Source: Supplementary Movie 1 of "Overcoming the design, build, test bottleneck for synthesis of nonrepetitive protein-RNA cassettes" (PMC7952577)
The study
The authors measure, in bacteria, how thousands of RNA hairpin variants bind the coat proteins of phages MS2 (MCP), PP7 (PCP) and Qβ (QCP), train neural networks on the data, and use chosen sites to build RNA cassettes without sequence repeats for imaging in cells.

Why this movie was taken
It is one of the tests of library-derived cassettes in mammalian cells. Live human U2OS bone osteosarcoma cells were transiently transfected with two plasmids: MCP fused to three blue fluorescent proteins (MCP-3xBFP), and a CMV-driven cassette encoding an RNA with ten different MS2-type sites taken from the library (10xMS2-OL). Blue reports where MCP is, whether or not it is bound to RNA; grey is the transmitted-light DIC image, merged in one panel. Widefield epifluorescence, 40x oil objective, single Z-plane, 1.5 s exposure, 30 s between time points per the methods. No clock or scale bar is visible in the frames supplied; total duration is not stated.

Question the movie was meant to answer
How is the blue MCP signal distributed in the cell, how does it change over time, and how does it relate to features in the DIC image?

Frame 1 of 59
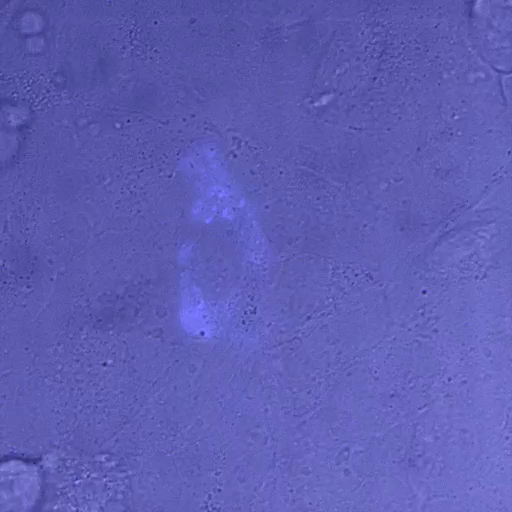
In this system, a U2OS cell makes both halves of an RNA tag. The CMV-driven cassette is transcribed in the nucleus into an RNA with ten different MS2-type hairpins, and MCP-3xBFP is translated in the cytoplasm. MCP binds each hairpin as a dimer, so one RNA could gather up to about twenty fusion proteins and stand out as a spot above free protein. The movie probes where MCP collects and whether those places move or match structures in DIC.

At the start, one cell in a crowded layer clearly expresses MCP-3xBFP; its neighbours show no signal above background, as expected when transient transfection reaches only some cells. MCP surrounds a dim oval that is probably the nucleus. A dimer of this fusion, near 190 kDa, should enter slowly at best by diffusion, which could explain the depletion. Size may not decide alone: in Supplementary Movie 3 of this study, MCP-BFP lights bodies inside the nucleus.

The cytoplasmic MCP is uneven: small bright patches cluster at one end of the oval, while a smoother, brighter lobe lies at the other. The patches could be RNA-protein clusters, but protein aggregates or BFP persisting in lysosomes could look alike, and the lobe may simply be thicker cytoplasm. DIC granules occur in MCP-negative cells too, so they are probably ordinary vesicles or lipid droplets.

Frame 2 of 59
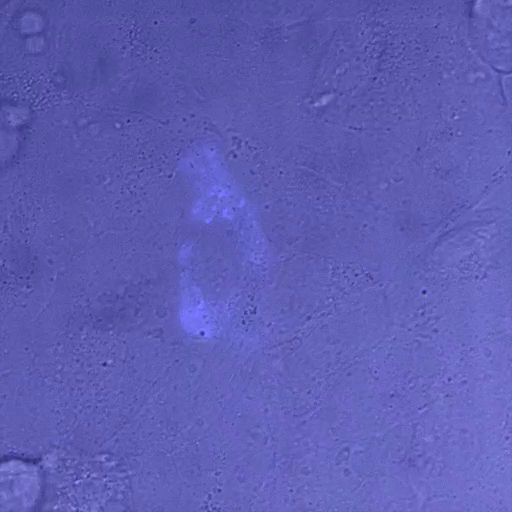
The system gives no new information here, because this frame repeats the previous image: every DIC granule and MCP patch sits exactly where it was, and only coding noise differs. The unchanged patches, lobe and dim nuclear oval therefore do not show that MCP is immobile. They cannot separate freely diffusing RNA-MCP particles from large or tethered bodies, and they cannot say how fast unbound MCP spreads through the cytoplasm.

The test will come with the next real update. In the cytoplasm of other U2OS cells, single labelled mRNAs diffuse at about 0.1 µm²/s (PMC6913125), so a free one would wander about 3 µm in 30 s and would not keep its place among its neighbours. RNA-protein clusters, aggregates or lysosomes held among perinuclear organelles would.

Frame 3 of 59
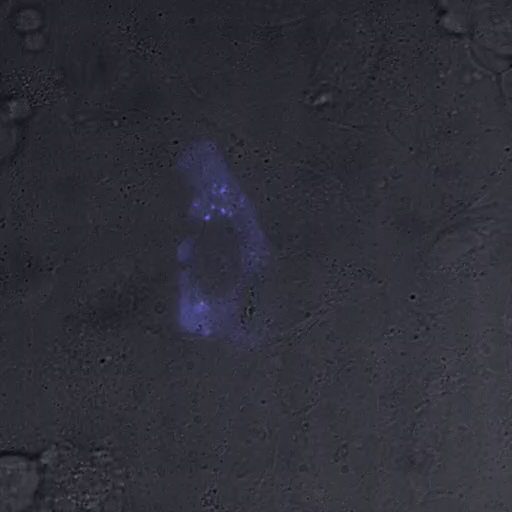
MCP now resolves into about ten compact puncta packed beside one end of the nucleus, where the earlier notes saw broad patches. The puncta probably did not just form: the same group can be picked out, broader, beneath the bright veil of the opening image. The whole field darkened, MCP-negative cells included, so a display or illumination change, together with a probable focus shift, likely unmasked them, and any apparent MCP gain or loss here is unreliable.

Their grouping at one nuclear pole, where the patches were, suggests confined structures. RNA-MCP clusters remain possible, but lysosomes or aggregates gathered near the centrosome could look the same. The opposite lobe also contains small bright spots, so calling it smooth was wrong; its diffuse part can still be thicker cytoplasm.

The oval is now sharply darker than the cytoplasm, strengthening the case for nuclear depletion. No nuclear MCP spot is visible, but scarce nuclear MCP could leave cassette transcription sites unmarked. DIC granules look rearranged, but even rounded cells that stay put change their texture in this step, so granule movement cannot be read from it.

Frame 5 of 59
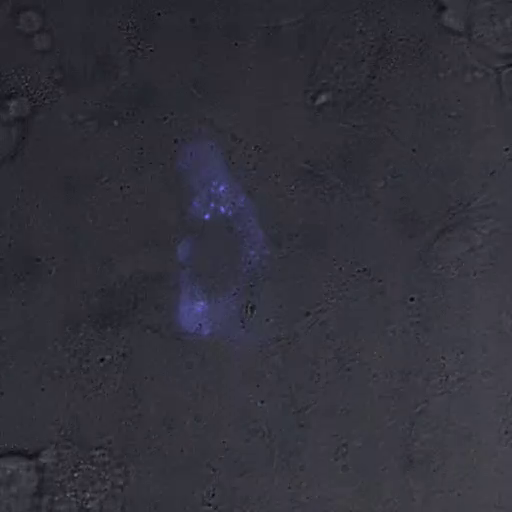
The MCP puncta hold their arrangement through one real update, about 30 s by the methods. The same group sits at the nuclear pole, with nearly unchanged spacing and no clear fusion, splitting or loss. Overall brightness is now comparable between the two frames, so this persistence is better evidence than the previous step gave: the puncta were probably unmasked then, not newly assembled. Single labelled mRNAs in the cytoplasm of other U2OS cells diffuse at about 0.1 µm²/s (PMC6913125) and would be expected to wander about 3 µm in this time, scrambling such a pattern, so these are more likely large or tethered bodies. RNA-rich clusters, protein aggregates and lysosomes all still fit.

Meanwhile, DIC granules in the MCP-negative areas beside the cell appear to rearrange, probably through motor-driven transport and local jostling of vesicles or lipid droplets, although fine detail is also lost across the field. They lie outside the MCP-positive cytoplasm, so they show that organelles move in this layer, not that the puncta resist the same forces.

The nucleus stays MCP-poor and the opposite lobe keeps its bright spots. MCP at the thin margin beyond that lobe looks slightly fainter, too little to call retraction.

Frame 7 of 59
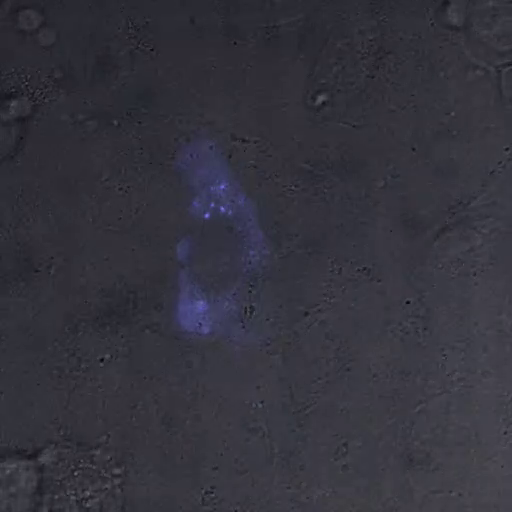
The MCP puncta keep their overall layout but change individually. The spots bordering the nucleus persist in nearly the same arc, while those farther out dim and lose definition, with the upper pair slightly rearranged. Diffuse MCP in the opposite lobe hardly fades, and the inner spots lose little, so bleaching alone is a poor explanation. A shift of the whole focal plane is also unlikely, because the inner spots and the DIC detail of neighbouring cells stay equally sharp. The outer bodies have more likely moved in depth themselves. Partial dispersal of RNA-MCP clusters is possible but not shown. The persistent inner group still favours large or confined bodies.

Small dark DIC granules sit within the MCP-positive flank and lobe without matching bright MCP spots. Some are probably vesicles or lipid droplets that exclude cytosolic protein, which argues against MCP coating every granule.

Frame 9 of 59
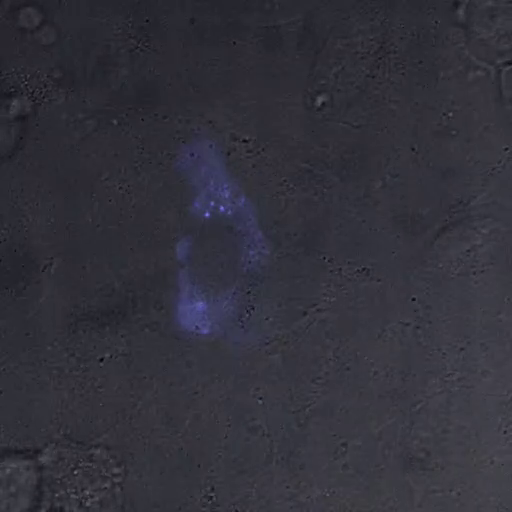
The MCP bodies beside the nucleus appear to differ in stability. The four or so bright puncta bordering the nuclear pole keep nearly the same arc and spacing, whereas the outer group dims again and its former bright pair becomes a few weaker, rearranged spots. This favours inner bodies that are large or tethered. The outer ones may be more mobile, or leaving the focal plane; true loss of MCP from RNA clusters is not shown. The lobe across the nucleus keeps its bright spots, and no nuclear MCP spot appears.

DIC granules flanking that lobe loosen from a compact column into a sparser group, without a matching change in MCP. They are probably vesicles or lipid droplets moving independently of the puncta.

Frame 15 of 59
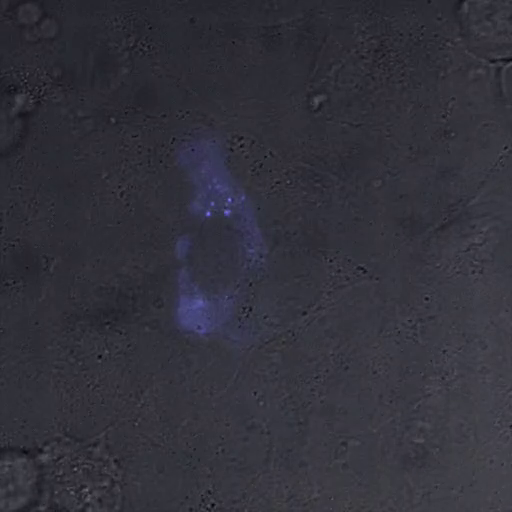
The MCP bodies at the nuclear pole are mobile, but their movement is short-range. The two on one side keep their places, while those on the other side rearrange early in the interval: two draw together into a closely stacked pair that later looks like one broader body, and a bright spot stands above them. That spot may be one that moved, by roughly 2-3 µm if this nucleus is of typical size, or one that entered focus. The broader body could reflect docking, fusion or overlap in depth, which a single plane cannot separate. The inner arc is therefore not fixed as a whole. Confined jostling with occasional pairing fits lysosomes, aggregates or RNA-MCP condensates alike.

The outer puncta are reduced to a few faint spots, and the lobe's bright spots lose contrast while its diffuse MCP remains, so defocus, bleaching or dispersal are all possible. The nucleus stays MCP-poor.

DIC granules scatter beside the far tip of the MCP-positive cytoplasm, and others gather into a dark cluster well away from it, without corresponding MCP signal. They are probably vesicles or lipid droplets moving independently of MCP.

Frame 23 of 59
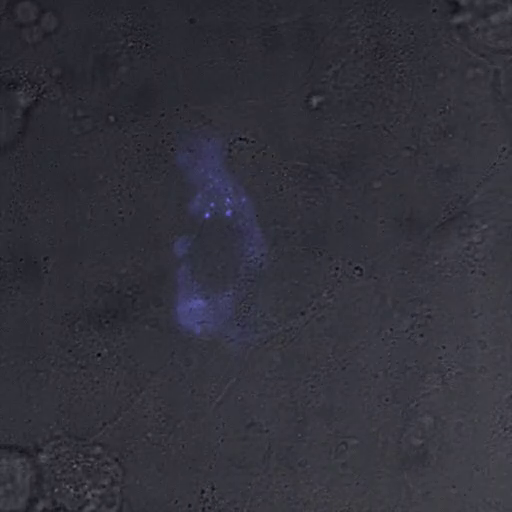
The MCP bodies at the nuclear pole settle into a more stable arrangement. Across several image updates, the pair on one side barely shifts. On the other side, the lower body stays bright and becomes more compact, while a weaker spot lies between it and the upper one. The earlier broad body therefore may have been two overlapping or docked bodies, with one since shifted, so fusion is not established. Movement this limited, with no exchange between the two sides, suggests bodies tethered or caged by crowded perinuclear cytoplasm; it still does not separate RNA-MCP condensates from lysosomes or aggregates.

Away from the MCP, DIC granules are more dynamic. A loose group in the MCP-negative area draws into a compact, ring-like cluster by mid-interval and stays there, while the column beside the lobe loses definition. Vesicle transport or clustering could explain the gathering, though focus may affect the column. No MCP accumulates at either site, further separating these granules from the puncta.

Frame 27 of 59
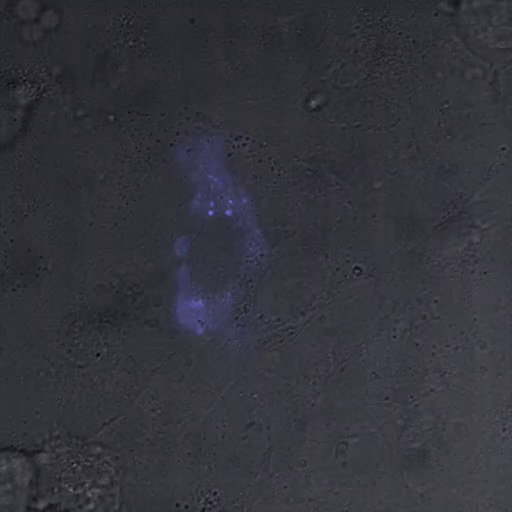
The MCP bodies at the nuclear pole still make small, independent moves, so the pair that seemed fixed through the last interval is not rigidly tethered. Its lower body first shifts toward its partner, then the two stay close, while the lower body on the other side keeps its place beside the nucleus; whole-cell drift therefore cannot explain the shift. Above that stationary body, the weak intermediate spot is no longer distinct and one small spot remains, through overlap, fusion or loss of focus. Such caged jostling is compatible with RNA-MCP condensates, lysosomes or aggregates. A short row of faint MCP spots farther from the nucleus also sharpens, perhaps by entering focus.

DIC granules rearrange mainly in the second update. The compact group by the far cytoplasmic tip scatters, and granules beside the ring-like body disappear from their former position while the ring remains, probably through vesicle movement, with focus contributing. MCP does not follow either change, and the nucleus stays MCP-poor.

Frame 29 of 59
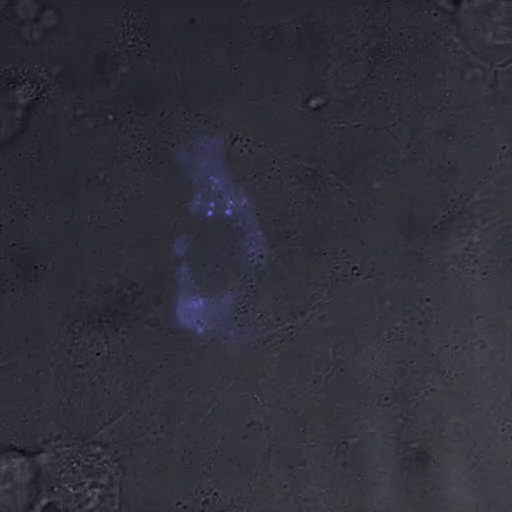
The main MCP bodies at the nuclear pole stay caged through this single image update: all four keep their pairing beside the nucleus, with only slight shifts. Nothing visibly fuses or crosses between the two sides, as expected for bodies confined by crowded perinuclear cytoplasm. Fainter MCP spots farther from the nucleus are somewhat clearer, but the field also darkens and its shading changes, so they may have been unmasked or entered focus rather than newly assembled from RNA and MCP.

In the MCP-negative area, the ring-like DIC body loses its regular outline, and small granules appear beside it where the last note saw them vanish. Their quick return suggests that they had moved out of focus, or that other vesicles moved in, so the earlier disappearance need not mean lasting transport away. Other granules nearby also rearrange. No MCP joins them, while the lobe keeps its diffuse MCP and the nucleus stays MCP-poor.

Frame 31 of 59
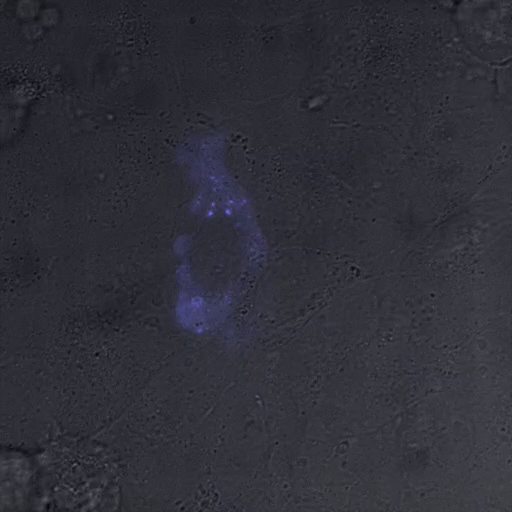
The four main MCP bodies at the nuclear pole remain caged. Across the one real image update they keep their pairing and move by far less than their own width, so they again behave like large or confined structures rather than freely diffusing single RNAs. A fifth spot, farther to the side, becomes compact. It is not new: a fainter spot has held that place since the early frames. Fine grain sharpens across the whole image too, even in empty areas, so the spot was more likely rendered better than assembled from new RNA and MCP.

In the opposite lobe, a bright patch now looks like a small ring with a dimmer centre. MCP might surround a vesicle or droplet that excludes it, or several spots may lie close together around a DIC granule; one update cannot decide.

DIC granules now stand out on both sides of the far cytoplasmic tip, probably vesicles or lipid droplets, some of which may only have become easier to see. No matching MCP spots appear there, and the nucleus stays MCP-poor.

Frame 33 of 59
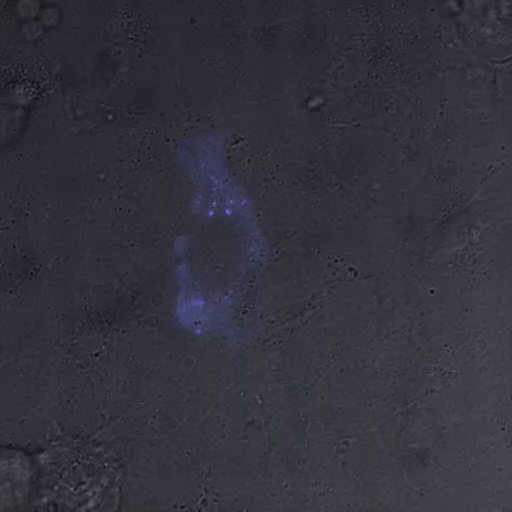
The four main MCP bodies at the nuclear pole keep nearly the same positions through this update, and the fifth spot stays in place but looks dimmer and less compact. Bodies this still, in cytoplasm where DIC granules keep moving, are probably large or held locally. Stillness alone cannot tell RNA-MCP condensates from lysosomes or aggregates.

In the opposite lobe, the small MCP ring from the last note becomes a flat, bar-like patch. Fine detail also softens across the whole image, so the dim centre may have blurred away rather than filled, and an MCP shell around a vesicle is neither shown nor excluded. Lower in that lobe, a pair of dark DIC granules lies directly against a bright MCP spot without overlapping it. They are probably droplets or vesicles that exclude the protein, and the spot may be attached to one of them.

Granules lining the far cytoplasmic tip thin out, while more appear around the dark body in the MCP-negative area. Local vesicle movement probably contributes to both, along with the loss of fine detail. MCP follows neither change.

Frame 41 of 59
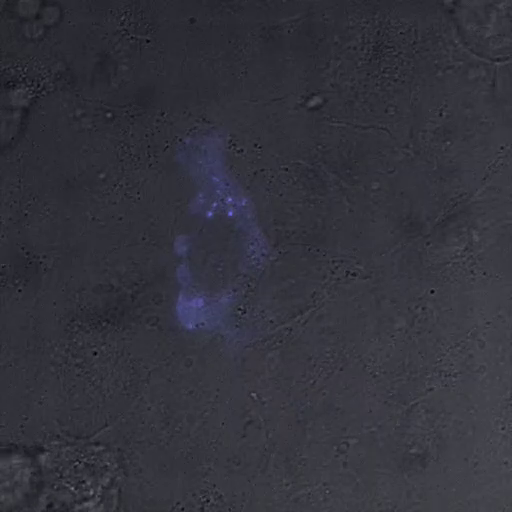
The MCP bodies at the nuclear pole keep their pairing but loosen slightly. Over several updates, the pair on one side spreads apart as its upper body moves away from the nucleus, while the other pair moves less and the fifth spot stays in place. Unequal, small moves without exchange or visible fusion again fit bodies caged in crowded cytoplasm; RNA-MCP condensates, lysosomes and aggregates all remain possible.

The thin MCP-positive strip along one side of the nucleus looks more beaded. The dim gap between its two segments has been there since the early frames, but the lower segment now narrows where it joins the lobe and rounds into a second bulge. Cytoplasm probably redistributed or the local cell edge changed shape.

In the lobe, the bar-like patch becomes two-lobed. The marginal MCP spot and its pair of dark granules turn around each other by about a quarter turn or more while staying in near contact, about a micrometre apart. Partners that turn without separating are probably linked, for example MCP attached to the surface of a vesicle or droplet, although crowding could also hold them together.

Granules at the far tip spread from a tight group into a loose row, and those around the dark body in the MCP-negative area thin out, without matching MCP movement.

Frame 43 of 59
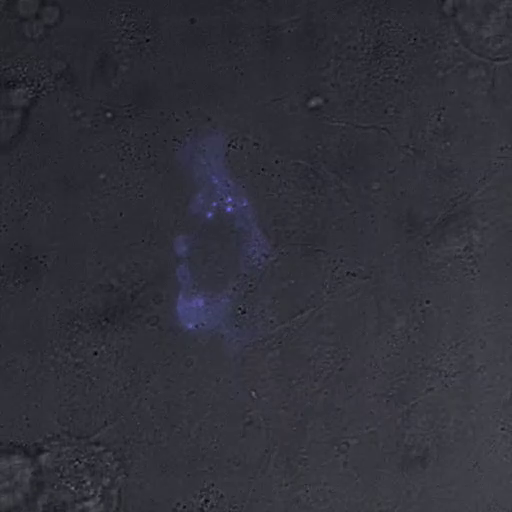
One MCP body at the nuclear pole makes a short move of its own while its neighbours stay put, which again fits bodies caged in crowded cytoplasm rather than locked to the nucleus or to each other. In the pair nearer the fifth spot, the lower body shifts away from the nucleus toward its partner by about its own width, roughly a micrometre if this nucleus is of typical size. The opposite pair and the fifth spot barely move, so cell or stage drift cannot explain it. Local jostling or a brief motor pull could. The two remain separate, so this approach does not test whether they can fuse like liquid RNA-MCP condensates.

A faint spot at the outer flank blurs away, and fine DIC detail softens, so defocus is more likely than loss of MCP. The strip beside the nucleus keeps its beaded outline, which makes that shape more than a momentary change. Granules near the far tip rearrange without matching MCP, and the nucleus stays MCP-poor.

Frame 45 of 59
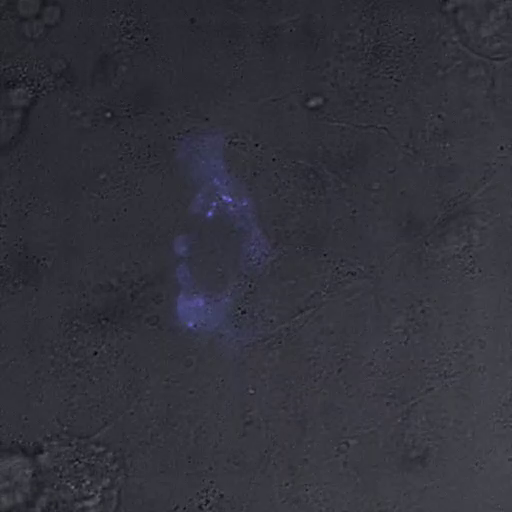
The MCP pair nearer the fifth spot now closes up. In one image update the bright lower body leaves its place beside the nucleus, where only a faint spot remains, and a short, oblique bar with two bright parts appears where its partner was. One part sits where the partner already was; the other is new. The lower body has probably continued the approach seen last time, by roughly 3 µm if this nucleus is of typical size, and docked or overlapped in depth. The pair's combined brightness stays within its usual scatter, which agrees with a move, but the lower body could instead have left focus, leaving the faint spot, while another body came in. The bar has not rounded up, so liquid-like fusion is not shown. RNA-MCP granules remain possible, because related hairpin RNA and coat-protein granules are gel-like (PMC9649756); tethered lysosomes or sticking aggregates fit too. The opposite pair and fifth spot hold their places, so the move is local, perhaps a brief motor pull.

In the lobe, the marginal MCP spot and the nearer dark granule stay side by side, while the second granule fades. The compact granule group near the far tip loosens into a sparse row, with no matching MCP movement, and the nucleus stays MCP-poor.

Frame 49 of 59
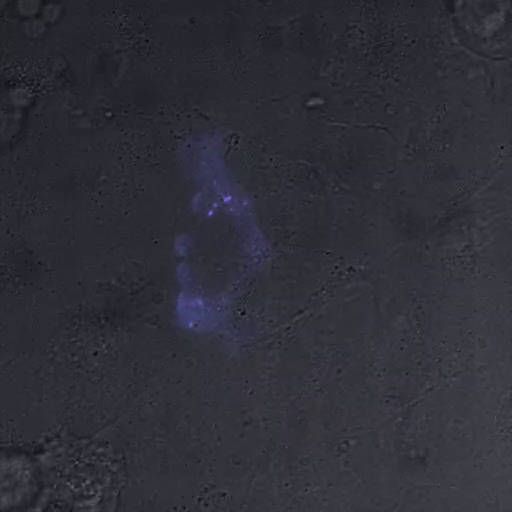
The MCP pair that closed up beside the fifth spot stays together through two more image updates, while the place its lower body left keeps only a faint spot, much dimmer than that body was. This favours docking or overlap over a brief loss of focus, though a body lasting out of focus is not excluded; the faint spot may be a small neighbour that the bright body had hidden. The pair is not static: the oblique bar first shortens into a compact, flat body, then shows two lobes again, tilted the other way. It seems to turn or rearrange without rounding into one sphere. Tethered lysosomes, sticking aggregates or gel-like RNA-MCP granules could all do this. The opposite pair and the fifth spot barely move, so the change is local.

In the lobe, the marginal MCP spot and its dark granule keep the same separation and the same orientation, so they behave as a linked pair rather than as chance neighbours. At the far tip, the sparse row of granules gives way to a compact, loop-like group, probably by vesicle movement. No MCP gathers there, and the nucleus stays MCP-poor.

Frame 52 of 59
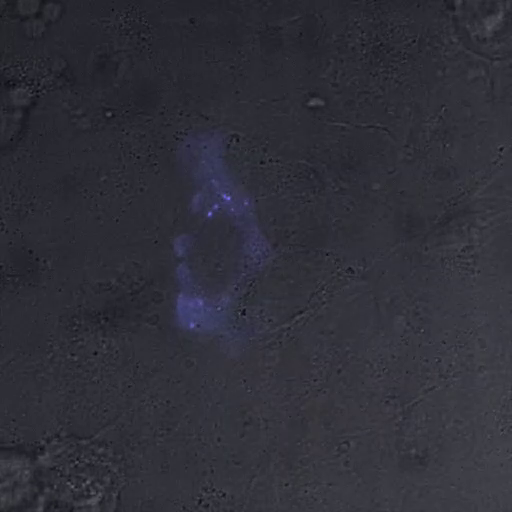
The MCP pair beside the fifth spot remains together but turns again. In the one real image update, its two bright lobes swing from one oblique tilt to the opposite one without rounding up. Repeated reorientation fits two linked or closely caged bodies better than rapid, liquid-like fusion, although overlap in depth could mimic linkage. It does not argue against RNA-MCP granules as such, because related hairpin RNA and coat-protein granules are gel-like (PMC9649756). The opposite pair barely moves, so the turn is local.

The faint spot between the turning pair and the nucleus, present since the pair closed up, sharpens slightly, and the fifth spot also looks more compact. Both probably came into better focus. The faint spot's steady place suggests a separate small body; if it is instead the lower body seen out of focus, the two-lobed bar must include another body, and the earlier docking is less certain.

In the MCP-negative area, scattered DIC granules give way to one compact dark, ring-like group, while the loop at the far tip shrinks. Vesicle clustering is likely, with focus contributing. MCP follows neither change, and the nucleus stays MCP-poor.

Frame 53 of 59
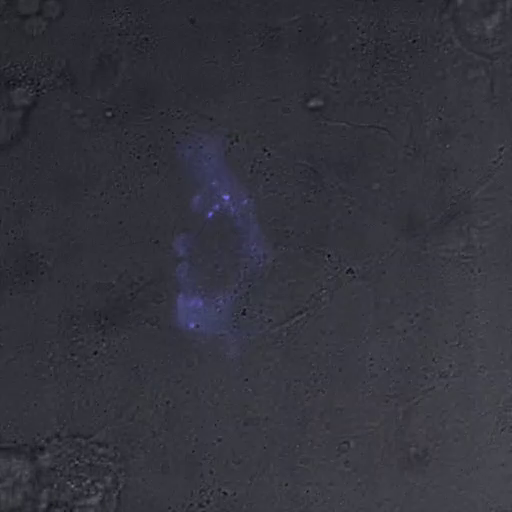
The MCP pair beside the fifth spot draws into one compact, slightly notched body, while the opposite pair keeps its place, with only its lower member looking more elongated. The bar shortened earlier and then showed two lobes again, so this is better explained by two linked or caged bodies turning partly end-on, or overlapping in depth, than by completed fusion of RNA-MCP condensates. Lysosomes or aggregates could behave the same way.

The faint spot between that pair and the nucleus blurs into a streak but keeps its place, and the fifth spot dims slightly, so last note's sharpening was probably brief focus, not assembly. The MCP-positive flank also looks narrower; slight edge retraction or defocus could cause this.

Dark DIC granules appear in the MCP-negative area outside the puncta-bearing end, probably vesicles moving or entering focus. They gather no MCP. The marginal MCP spot and its dark granule remain side by side at unchanged spacing and orientation, again as a linked pair would, and the nucleus stays MCP-poor.

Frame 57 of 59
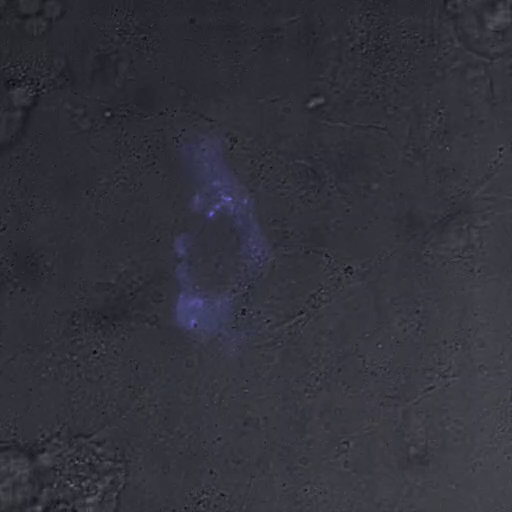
The MCP pair beside the fifth spot opens out again. It stays compact through the first of two real image updates, then stretches into an irregular bar with more than one bright part. This reversal weakens complete, liquid-like fusion of RNA-MCP condensates and favours linked or closely caged bodies that turn, although shifting overlap in depth could look similar. The lower body of the opposite pair holds its place, so the change is local. Faint spots now nearly bridge the two groups into an arc, but no body visibly crosses between them.

In the lobe, the marginal MCP spot becomes elongated and hugs its dark granule more closely. Their unchanged orientation and short spacing fit MCP held at one side of a vesicle or droplet, not a complete coat around it.

In the MCP-negative area, the dark granules outside the puncta-bearing end largely disappear, and the ring-like group loosens, probably through vesicle movement plus defocus, as finer DIC texture also changes there. MCP follows neither change, and the nucleus stays MCP-poor.

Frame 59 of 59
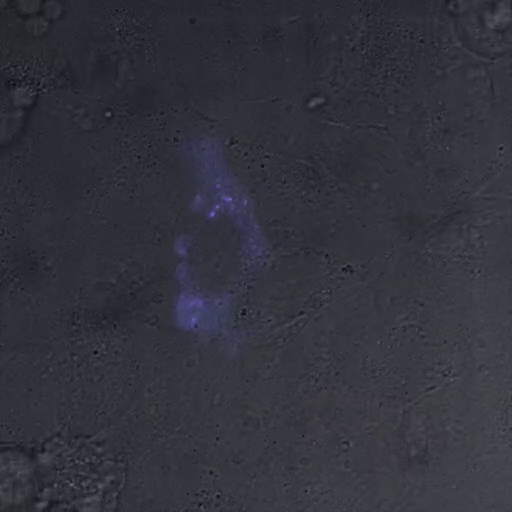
The MCP bodies at the nuclear pole end the movie as a caged cluster of separate puncta. In the one real image update, the near-continuous arc breaks into discrete spots, so last note's bridge was probably crowding and blur rather than bodies joining. The irregular bar beside the fifth spot shortens again, while the lower body of the opposite pair stays beside the nucleus but looks slightly elongated. Repeated shape changes without lasting rounding still favour linked or overlapping bodies over completed fusion.

Dark DIC granules reappear outside the puncta-bearing end. Their appearance, loss and return suggest vesicles moving through focus; no MCP joins them. In the lobe, the marginal MCP spot stretches along one side of its granule and still touches it, so the two remain paired.

Overall, MCP remains cytoplasmic, with persistent, locally mobile puncta. Most DIC granules carry no MCP, and the paired spot and granule in the lobe are the exception. Whether the puncta contain cassette RNA remains open: that would need an independent RNA label or this same fusion without the cassette.

